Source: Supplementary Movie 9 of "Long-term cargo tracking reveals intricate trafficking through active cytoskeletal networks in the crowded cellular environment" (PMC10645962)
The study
The authors use interferometric scattering (iSCAT) microscopy, which needs no label, to follow many cargos (likely vesicles) moving along the cytoskeleton in living COS-7 monkey kidney cells.

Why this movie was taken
It is one of three movies (8 to 10) covering parts of one long track of a "dimeric cargo", two cargos that travel as a pair. No drug treatment is mentioned for this cell, which had been fed 20-nm fluorescent beads; fluorescence is not shown here. Two grey panels show the same area. Left, judging by its look, is SBR-iSCAT (static background removed): cell structures and cargos, moving or still, appear bright or dark. Right is TD-iSCAT (time-differential): things that move between two times 0.2 s apart appear as a bright and dark pair, with dark to bright giving the direction; still things fade. Imaging was at 50 Hz; the printed clock runs from 36.00 to about 63.96 s. The scale bar length is not stated in the text available.

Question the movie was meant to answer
How does the paired cargo move during this part of its track, and what does it meet on the way?

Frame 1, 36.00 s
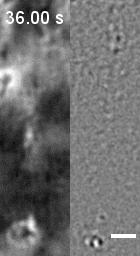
This is a strip of cytoplasm in a living COS-7 cell, where vesicles and other organelles share space with a dense cytoskeleton. In such cells, kinesins generally carry cargo toward microtubule plus ends and dynein toward minus ends, while myosins work on actin. A cargo often holds several motors, so it can run, stall, reverse or switch tracks. Two cargos travelling as a pair raise further questions: whether they stay joined, how they turn around each other, and whether they pass or stick when they meet an organelle or a filament crossing. Nothing here is labelled; contrast comes from scattered light, and its sign can change with height, so bright or dark does not identify an organelle.

At 36.00 s the paired cargo is probably the bright body parked on the upper edge of a ring-shaped body, possibly a large vesicle or endosome. The companion movie of the earlier part of this track shows a bright cargo running down the strip to this rim by about 14 s and staying there. The authors describe the pair halting at a large obstacle, which fits this ring. The bright body gives little differential signal, so it is held nearly still. The strong alternating lobes map instead to the ring's lower edge, where something moves mostly sideways, most likely ring contents or a small tethered cargo. The elongated bright body midway along the strip is stationary for now.

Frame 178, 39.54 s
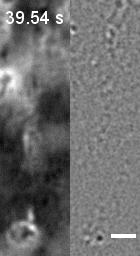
The bright cargo at the rim begins to lift off the ring-shaped body in a sudden short step, as expected if its motors pull against whatever holds it there. The differential signal along this projection rises weakly at 37.20 s and strongly from 38.7 to 39.2 s, with the dark-to-bright order pointing away from the ring, then subsides. By 39.54 s the cargo's tip lies about a quarter of a scale bar farther out, and most of the separation appears in that last step, when a narrowing divides the outer spot from a bright patch left on the rim. This could be the cargo partly detaching, its two members drawing apart, or a membrane tubule being pulled out; a change in height could also alter the contrast. A connection to the rim is still visible.

The ring itself stays put while its lower edge jostles sideways at 36.00 and 38.34 s, times when the projection is quiet, so the two movements seem separate.

The elongated body midway, still at 36.00 s, shifts between 36.60 and 37.74 s, then settles, longer and dimmer.

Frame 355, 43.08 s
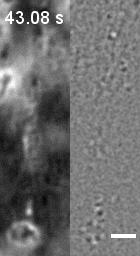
The paired cargo breaks away from the ring-shaped body, as expected if motor pull finally overcomes whatever held it there. Its outer spot stays close to the rim through 41.34 s with little differential signal. A strong signal appears there from about 41.5 s, and by 42.48 s a dark gap separates the cargo from the rim. The dark-to-bright order points away from the ring, and the signal is weaker by 43.08 s after an advance of about a fifth of a scale bar, so this is a short run followed by slowing.

The outer spot itself moves off without a break in its path and becomes a compact spot with a tapered leading part, probably the pair seen end to end. The bright patch on the rim stays where it was and only dims somewhat, as expected if it belongs to the ring and has lost overlap with the cargo. Scission of a membrane tubule remains possible, and a thin tether could be invisible. The ring stays behind and still jostles at its lower edge, so that movement does not depend on the cargo being there.

Near the far end, brief signals, strongest around 40 and 40.74 s, suggest other small cargos moving, but these sightings cannot be linked into one track.

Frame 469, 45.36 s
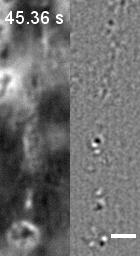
The paired cargo keeps creeping away from the ring-shaped body along the same line, so the slowing I described at 43.08 s was not a stall. The compact spot advances about a third of a scale bar in 2.3 s with its tapered leading part still ahead. Its dark-to-bright signal keeps pointing forward, strongest at 43.86 s and weaker by 45.00 s. This steady, one-directional movement suggests motors of one polarity dominating on one track, probably against drag or a residual tether. By 45.36 s separate lobes mark the tip and the rear spot, supporting two members in tandem, though a stretched carrier could look similar.

The elongated body ahead stays quiet until about 45.2 s; strong lobes mark its middle part from 45.30 s, although the pair is still most of a scale bar short of its near end. That movement therefore does not need contact; a small cargo on it, or a shared filament being tugged, could explain it. The ring, mostly quiet meanwhile, jostles again at its lower edge.

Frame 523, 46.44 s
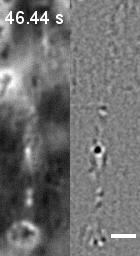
The paired cargo slows almost to a stall as material on the elongated body ahead starts running toward it. The pair's differential signal fades by 45.90 s and stays weak, while its tapered leading part becomes a second compact spot. This strengthens the case for two members in tandem rather than one stretched carrier; their spacing stays close to a third of a scale bar, so they are not drawing apart as the motors stop advancing.

On the elongated body, the strong signal points back toward the ring and advances about a third of a scale bar in 1.1 s, more than twice the pair's earlier pace, as its diffuse streak condenses into a bright spot. This favours a cargo moving along or inside that body, though the body itself may be contracting or being pulled. Parallel lobes beside it indicate a sideways shift too. A weaker signal farther back creeps the same way from 45.72 s, either a following cargo or the body's trailing end.

Opposite motors on one microtubule, or neighbouring tracks, could allow this opposing traffic. A clear gap remains, so direct collision did not cause the stall.

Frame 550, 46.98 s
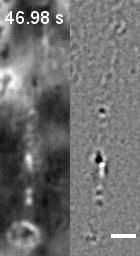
The paired cargo's stall proves brief. Its two members edge away from the ring-shaped body again, by only a few hundredths of a scale bar, with dark-to-bright signals still pointing forward. These strengthen by 46.62 s and weaken by 46.98 s. The spots stay in tandem at nearly constant spacing, as expected if they are linked and pulled against resistance, though two cargos on one track could look similar.

The bright material on the elongated body speeds up toward them. Its peak covers about a third of a scale bar in 0.54 s, roughly twice its previous pace, with much of that late in the interval. Yet its leading edge hardly advances, so the streak shortens from behind. This favours a stretched carrier gathering up its rear, or cargo bunching against resistance ahead, over a rigid vesicle running freely. A spot farther back creeps the same way, possibly on the same track.

A gap still separates the opposing traffic, and the ring quiets.

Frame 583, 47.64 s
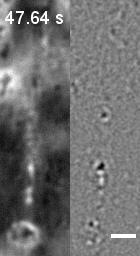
The opposing cargo keeps running toward the paired cargo, which has stopped again. The pair's two differential signals vanish by 47.10 s and stay faint, and its members keep almost the same position and spacing, so its last advance was a short nudge between stalls.

The oncoming bright material covers about 0.4 of a scale bar in 0.66 s, at least as fast as before, with its signal still directed at the pair. Its leading end now advances too, and the gap shrinks to roughly half. This favours a cargo, or a deformable carrier, being hauled forward over one merely gathering up its rear. It also drifts slightly to one side of the pair's line, which could place it on a neighbouring track or on another side of the same microtubule, but the two have not yet met or passed.

The spot farther back dims almost in place, probably through a change in height, so its stop is uncertain. The ring jostles intermittently, without visibly moving the pair.

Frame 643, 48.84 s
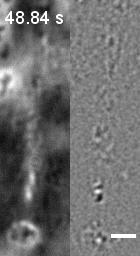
The paired cargo resumes its run away from the ring-shaped body, closes up on itself and meets the opposing cargo, which stops. The oncoming cargo covers about a third of a scale bar toward the pair, its differential signal weakening by 48.42 s and largely gone by 48.66 s. The pair stays nearly still until about 48.06 s, then both members give strong signals pointing forward at 48.24 s. Its rear member gains roughly a fifth of a scale bar, faster than its earlier creep, while the front member advances much less, so the two draw together and merge into one spot by 48.84 s. This is what would happen if motors on the rear keep pulling while the front is blocked.

The gap to the opposing cargo has closed and the material looks continuous, but the opposing spot remains recognisable, slightly to one side of the pair's line. Its arrest as the gap closes suggests steric blocking or opposing motors pulling on touching cargos, but an independent pause or vertical overlap is possible. They have not clearly passed or fused.

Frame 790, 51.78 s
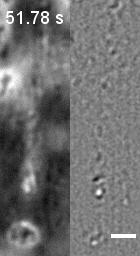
The paired cargo, now pressed against the opposing cargo, slows to a stop for about a second and then stirs again without having passed. Its merged bright spot gains roughly a quarter of a scale bar, more than half of it before 49.80 s, and the differential signal decays until almost nothing is left at 50.82 s. The once tandem material shortens into a broader wedge, with the pair's compact spot at the ring-ward end and the opposing cargo still visible as a separate spot diagonally beyond it. The pair's own two members can no longer be told apart, so they probably overlap or lie side by side.

Motion returns by 51.30 s. At 51.78 s the far end's signal points obliquely back toward the ring-shaped body, while the rear mainly brightens. Such a one-sided signal, like the dark one at 49.80 s, could reflect a height change or growing overlap rather than travel. The halt fits steric blocking or balanced opposing motors, and the restart probably involves sideways or vertical rearrangement. The ring keeps jostling even while the pair is still, so the two motions appear uncoupled.

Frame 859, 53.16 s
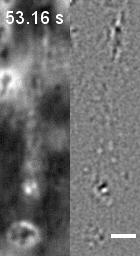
The opposing cargo resumes its run toward the ring-shaped body and draws alongside the paired cargo, which is held. After an unsettled phase to about 52.26 s, one strong signal consistently points ring-ward and slightly sideways. It follows the opposing cargo's spot, which advances about a quarter of a scale bar by 53.16 s, while the pair's brighter spot at the ring-ward end of the clump hardly moves. The elongated wedge collapses, and by 53.16 s two compact spots lie nearly side by side.

This favours one cargo sliding around a held neighbour, rather than the whole clump being dragged back. A parallel microtubule, or another side of the same one, could provide that path. Both spots stay resolved throughout, so the one that moves is most simply the same cargo that came down the strip. The pair's two members are still merged in their single spot, and passing is not yet complete.

Near the far end, a row of signals extends toward the ring from 52.68 s, perhaps a shifting filament, a tubule, or one or more small cargos running ring-ward. The ring still jostles.

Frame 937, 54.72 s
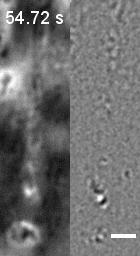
The opposing cargo comes to rest beside the paired cargo, and after nearly a second of quiet the pair begins to turn back toward the ring-shaped body. The opposing spot edges level with the pair's bright spot by about 53.5 s, and the differential signal is nearly gone at 54.18 s. At 54.48 s strong signals return, and by 54.72 s two stacked dark-to-bright signals point ring-ward. They lie over the bright spot and a dim shoulder on its ring-ward side, while the opposing spot dims but holds its place. The bright spot has shifted by less than a tenth of a scale bar, so the reversal is only starting. The shoulder could be the pair's second member swinging ahead, the front of the opposing cargo, or an interference fringe.

In reconstituted vesicles, dynein and kinesin-3 oppose each other during pauses and can then reverse the vesicle without a regulator [PMC10662051]. A similar change of balance, perhaps prompted by the blocked path, would fit here, but no motor is labelled.

Near the far end, signals keep moving ring-ward, changing sign around 53.6 s, which favours a small cargo running while its height changes, though a swinging tubule is possible. Inside the ring, dark material rearranges while the outline holds.

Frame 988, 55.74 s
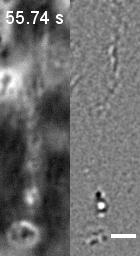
The paired cargo now runs toward the ring-shaped body and slips past the opposing cargo, which stays where it stopped. The pair's bright spot advances about a third of a scale bar in 1.0 s without a full stall, while the dimmer neighbour keeps its place. The dark-to-bright signal strengthens and swings from oblique to almost straight at the ring, so motors pulling ring-ward probably now dominate on the pair.

The two spots lie side by side at 55.26 s; by 55.74 s the bright one has stretched and moved ahead, leaving the dimmer one behind and to one side. One cargo leaving a parked neighbour explains this more simply than a linked pair rolling over. Because the two overlap closely before about 55.6 s, an exchange of material or a swap of one member cannot be excluded, and height changes could alter their brightness.

A gap to the ring remains. The ring's outline stays fixed while its interior and lower edge jostle. Near the far end, thin parallel dark and bright lines appear at 55.74 s, consistent with a filament or tubule shifting sideways.

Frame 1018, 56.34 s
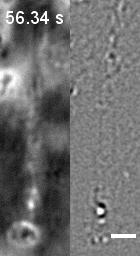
The paired cargo keeps running toward the ring-shaped body and pulls clear of the opposing cargo, which stays parked. The bright spot advances about a fifth of a scale bar in 0.6 s at a fairly steady pace, and its dark-to-bright signal stays strong. The signal near the parked cargo fades from about 56.04 s and is almost gone by 56.16 s; its spot barely moves, and the gap widens as the two line up in tandem.

This fits motors that stay engaged on the moving cargo while its neighbour is paused, perhaps snagged or held by opposing motors. It argues against the two being rigidly joined by their collision. Faint material still bridges them, so a compliant tether or shared membrane remains possible. A faint lobe runs ahead of the bright spot and could be the pair's other member, but an optical fringe would look similar, so whether the pair is still double is not shown here.

The moving cargo has not reached the ring, which jostles again from 56.04 s without contact. Near the far end, the filament- or tubule-like signal shifts and breaks up.

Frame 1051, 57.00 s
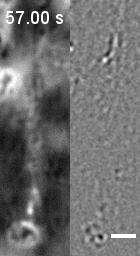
The paired cargo slows and stops just short of the ring-shaped body, while the opposing cargo stays parked behind it. The bright spot gains roughly a fifth of a scale bar, mostly before 56.70 s. Its ring-ward signal then weakens and is almost gone by 57.00 s, so this is another run ending in a pause. The parked cargo barely moves and the distance between them grows, with bright material still bridging them. A compliant tether holding back the moving cargo could explain the stop, as could motor detachment or crowding near the ring.

The ring's jostling spreads from its lower edge across much of its interior by 57.00 s, but a narrow gap remains and similar motion came earlier without contact, so the arriving cargo need not be the cause.

Near the far end, bent dark and bright lines with a compact bright head appear by 56.88 s and strengthen. The head points obliquely ring-ward while the limb behind it shifts sideways, which would fit an elongated cargo or tubule rounding a bend; a filament swinging sideways remains possible.

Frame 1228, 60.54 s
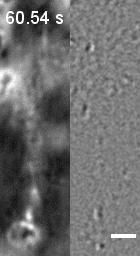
The paired cargo creeps the last short distance to the ring-shaped body and stops against its rim, while the opposing cargo is left behind. The pair's ring-ward signal is strong near 58.1 s and mostly gone by 59.94 s. Over the 3.5 s it gains about a quarter of a scale bar, several times slower than its last run, as expected for motors working against crowding or a tether. It now touches the rim in projection, but stays a distinct spot, so neither fusion nor a molecular attachment is shown. Its signal is sideways at 60.54 s, perhaps pivoting in place. The parked cargo hardly moves, and the bridge between them thins, as a tether drawn out might, without clearly breaking.

Farther up the strip, the elongated signal seen at 57.00 s becomes compact and travels ring-ward along a curved path for roughly two scale bars, slowing around 58.7–59.3 s, running again, then weakening. A small cargo on a bent track is the simplest reading. The ring's jostling has shrunk mostly to its lower edge despite the contact.

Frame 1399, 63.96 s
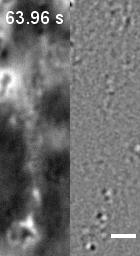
The paired cargo is pulled into closer contact with the ring-shaped body after about two seconds held at its rim. It barely moves until about 62.2 s, then strong dark-to-bright lobes appear at 62.82 s along the cargo and adjoining rim. Between about 62.8 and 63.42 s its spot closes the remaining quarter of a scale bar and merges with the bright rim, broadening into a wedge. Renewed motor pulling could press or slide it over the ring; fusion remains possible but is not shown, since overlap in depth would look similar. The rim thickens only where the cargo overlaps it, and the rest of the outline keeps its size and position, so a deformed ring is not shown. The ring's lower edge had been jostling already.

The opposing cargo stays behind, elongating and shifting very slightly ring-ward by 63.96 s, so any link between the two remains uncertain.

Farther up the strip, the small cargo that ran along the curved path moves on in bursts until about 61.7 s and then parks beside a dark region, standing out as a stationary spot by about 62 s.

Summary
In this strip of COS-7 cytoplasm, a paired cargo leaves a ring-shaped organelle, collides with a cargo coming the other way, reverses, and returns to the same rim. It steps partly off the rim at 38.7–39.2 s, breaks away from about 41.5 s and creeps off as two tandem spots, distinct by 46.44 s. Bright material on an elongated body ahead runs toward it from about 45.2 s. The two meet by 48.84 s, the pair's members merging into one spot, and motion nearly stops by 50.8 s. The opposing cargo then advances beside the held pair from about 52.3 s and parks by about 53.5 s. From about 54.4 s the pair's bright spot turns ring-ward and leaves the opposing cargo behind; it pauses just short of the ring at 57.0 s, touches the rim by 60.54 s and merges with it in projection by 63.42 s. Stop-and-go reversal fits opposing kinesins and dynein, with blocking and perhaps tethers, but no motor or filament was labelled, so these causes are inferred.

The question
The movie largely answers this. The pair moves away from the ring in short runs and stalls, in tandem at nearly constant spacing until contact. It meets an oncoming cargo head-on at about 48.8 s, halts against it, reverses about 5.5 s after contact, and comes back to the ring, which fits the authors' account of a collision that changes its direction followed by a stop at a large obstacle. The bright spot can be followed continuously through the encounter, and the spot left behind is most simply the opposing cargo. The companion movie of the next part supports this: the spot left behind later continues ring-ward past the ring's side, while a bright spot with a dimmer member leaves the rim and travels back up the strip, the direction the authors describe as toward the cell body. What remains unclear is how the two members are arranged on the way back, because they merge at contact, and close overlap until about 55.6 s means a swap cannot be strictly excluded. A physical link and rotation are unproven.

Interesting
First, the same rim site holds the cargo twice. In the companion movies it arrives there by about 14 s and, after the round trip shown here, stays until about 84 s. This could be a docking site, or a track crossing blocked by the ring. Confidence is high for position, low for attachment. Label Rab5, Rab7, LAMP1 and microtubules, and image in three dimensions.

Second, the reversal is delayed. The pair slows before touching the oncoming cargo (45.9–46.4 s), compacts at contact, waits, and turns back only after the opposing cargo has drawn alongside (53.5–54.4 s). A blocked path may let the motor balance shift, since opposing motors can reverse reconstituted vesicles after a pause [PMC10662051]. Confidence is low, from one encounter. Mark microtubule polarity, inhibit dynein or deplete kinesin-1, and compare many encounters.

Third, the ring's lower edge jostles whether the pair is away, approaching or docked, in this movie and both companions. Moving internal vesicles or a tethered small cargo could explain this. Confidence is moderate that it is independent of the pair. Deplete ATP and label luminal contents.

